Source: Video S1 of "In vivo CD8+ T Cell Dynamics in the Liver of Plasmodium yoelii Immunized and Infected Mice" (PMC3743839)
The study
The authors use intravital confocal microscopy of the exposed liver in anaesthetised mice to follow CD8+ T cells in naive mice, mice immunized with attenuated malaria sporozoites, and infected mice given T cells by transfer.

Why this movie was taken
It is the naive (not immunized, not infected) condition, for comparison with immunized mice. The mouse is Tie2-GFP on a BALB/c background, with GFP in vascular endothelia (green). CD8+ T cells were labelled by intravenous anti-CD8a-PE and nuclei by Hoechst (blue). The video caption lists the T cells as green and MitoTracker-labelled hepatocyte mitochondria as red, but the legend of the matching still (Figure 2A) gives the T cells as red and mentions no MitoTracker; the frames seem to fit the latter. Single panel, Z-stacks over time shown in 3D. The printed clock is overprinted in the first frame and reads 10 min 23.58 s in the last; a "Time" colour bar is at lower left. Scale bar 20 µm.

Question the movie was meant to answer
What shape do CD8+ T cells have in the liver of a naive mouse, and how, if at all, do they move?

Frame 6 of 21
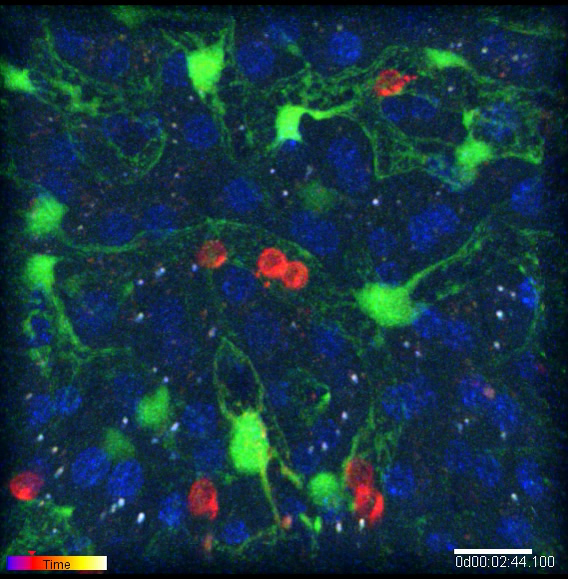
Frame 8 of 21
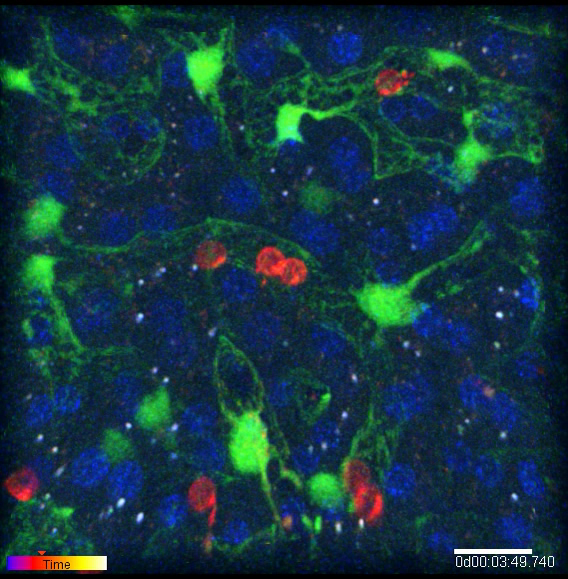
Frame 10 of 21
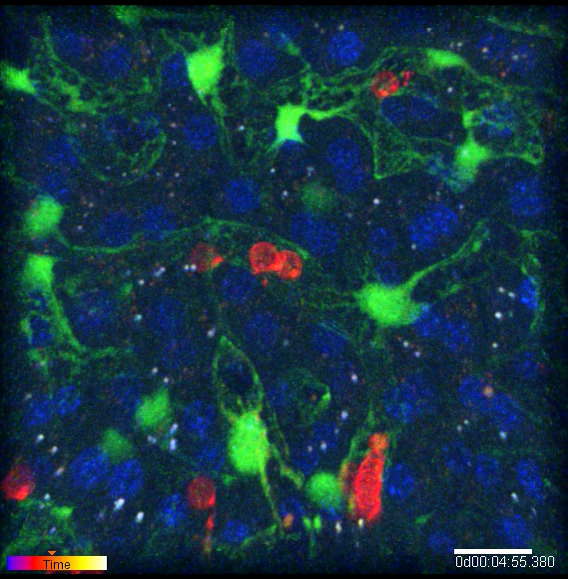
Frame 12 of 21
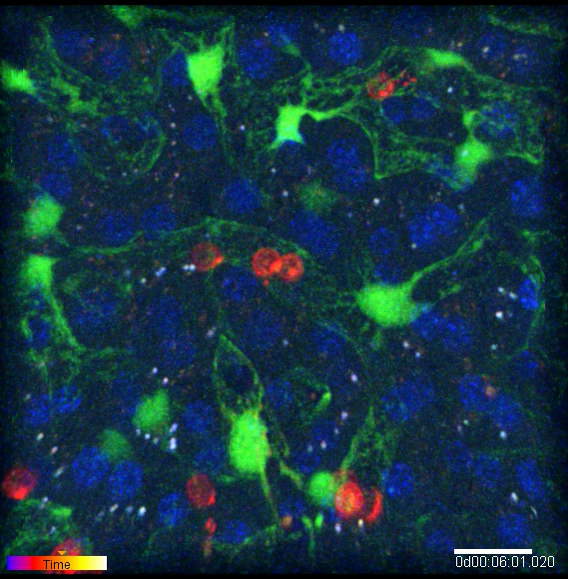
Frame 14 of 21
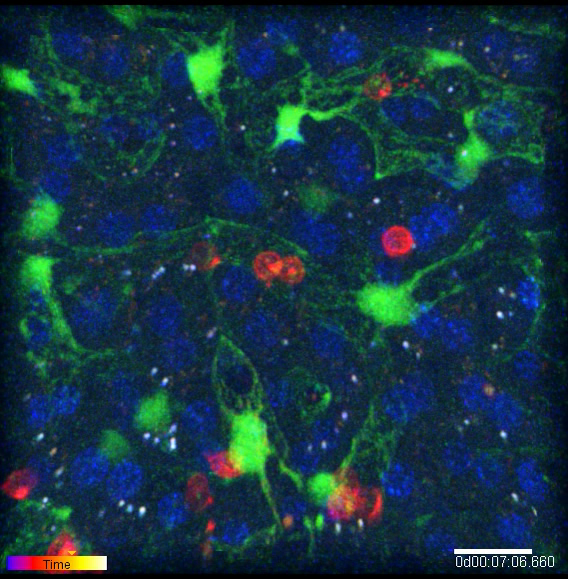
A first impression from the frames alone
A long, bright CD8a-labelled cell passes two arrested residents without clearing them away. Seen: at 3 min 50 s the two residents are alone. At 4 min 55 s a PE-bright body just over 20 µm long with a knob lies over them. At 6 min 1 s a round bright cell sits 6-7 µm away and both residents remain near their old places. Established: activated or patrolling CD8 T cells can elongate and crawl in sinusoids. Inference: a naive liver may hold a rare, experienced or motile CD8 cell among arrested ones, and the residents are held firmly enough to survive its passage. Flow-driven squeezing, or a resident that stretched briefly, would look similar at 66 s spacing.

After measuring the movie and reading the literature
Blood-borne T cell stops beside resting T cells
In the liver of an unimmunized mouse, a long bright "T cell" seen at one time point is probably a round cell blurred by its own movement during the slow depth scan, and a round cell is then found resting beside the two cells it seemed to pass.

The test that would settle this, reading the original optical sections, cannot be run: only projections were published. What follows rests on one event in one mouse.

In naive liver the authors found round CD8+ T cells, stationary or carried by the blood. The first reader saw a long cell at 4 min 55 s, taken as a motile cell passing two residents.

The long body is seen. It is about 22-23 µm with its knob, in 1 of 10 distinct images; every second frame is a repeat and frame 1 copies frame 10. Drift is at most 0.16 µm.

Passing is not seen. A round cell lies beside the residents in the next real image and stays to the end, moving about 1.4 µm/min, within the naive range of Figure 3. One of the two residents kept its place; the other shifted about 3 µm between frames 8 and 12. Firm holding is therefore not shown, and why it moved is untested.

I read the body as a cell, or two in a row, moving during the depth scan, at about 65%. Bars run across it. A simulated round shell moving through the sections makes such bars, while a simulated stretched cell does not, though the section spacing was assumed. Video S3 offers one counterpart, in 1 of 28 distinct images: a 34-35 µm chain of rings gone at the next time point.

Several measurements do not help or go against this. Three of four cells appearing in this movie are not long. Bar spacing overlaps that of ordinary cells. The raised PE signal would follow from stretching as well. The body above the resident holds 322 µm3, about one cell, so volume cannot exclude real stretching. Blue signal does not tie the body to the later round cell. One cell in single-plane Video S4 really did lengthen, from 8.2 to 14.4 µm, as it left. Squeezing by flow thus remains a fair rival.

A rare experienced, crawling CD8 cell is not supported: no long cell is present here in the other nine images, and no memory marker was used.

The source paper reports stationary and blood-speed cells but not this event; Figure 2A shows only two round cells at this spot. Searches found no closer case. What remains is one cell at rest beside two others; that it is the long body, settled, is inference.

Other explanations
Real squeezing by flow, alone (about 23%). FOR: one cell in single-plane Video S4 went from 19.3 x 15.9 px (8.2 x 6.8 µm) to 33.8 x 16.1 px (14.4 x 6.9 µm) in frames 13-23; the upper part of the long body has about one cell's volume. AGAINST: cross-bars; greater length. n = 1, an immunized mouse. Smear and squeezing may combine.

Motile, experienced CD8 cell crawling past (about 8%). FOR: elongated crawlers in S2. AGAINST: 0 of 9 other distinct images show a long cell here; round and about 1.4 µm/min afterwards. No CD44/CD62L marker: untested.

A resident stretching (about 2%). AGAINST: three cells afterwards.

Drift or decoder fault as sole cause (about 2%). AGAINST: stable registration; the same body in two encodings of one image.

Two separate cells end to end, one then leaving: included in the leading reading, not separable.

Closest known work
Nearest: PMC3743839 (source; opened in passages). Same movie; naive cells round, stationary or at flow speed. Left over: the single long image and one cell found resting beside two others.
PMC7527534 (review; opened in passages): liver intravital imaging, slow sinusoidal patrolling of iNKT cells; passages read have no naive CD8 cell lodging beside others.
PMC5958313 (opened in passages): CD8 T cells in Listeria-infected liver; infection and antigen present.
PMC3543396 (not opened, abstract only): tissue-motion artefacts, not cells moving during a Z-scan.
Searches in checks gave no closer case.

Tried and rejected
Autocorrelation of the long axis: weak 0.14 at 2.56 µm. Peak spacing as proof: seen in ordinary cells too. Volume as proof of smear: withdrawn, since the part above the resident is only 322 µm3. PE excess as proof: withdrawn, stretching raises it as well. Blue signal: does not link the long body to the round cell, and nearby nuclei confound it. Frame 1 as a second occurrence: a copy. Upper-resident edge in frame 10: failed. The arrival detector missed the lower-left edge cell and, in S3, also returns steps of crawling cells, so only its long-object count is used.

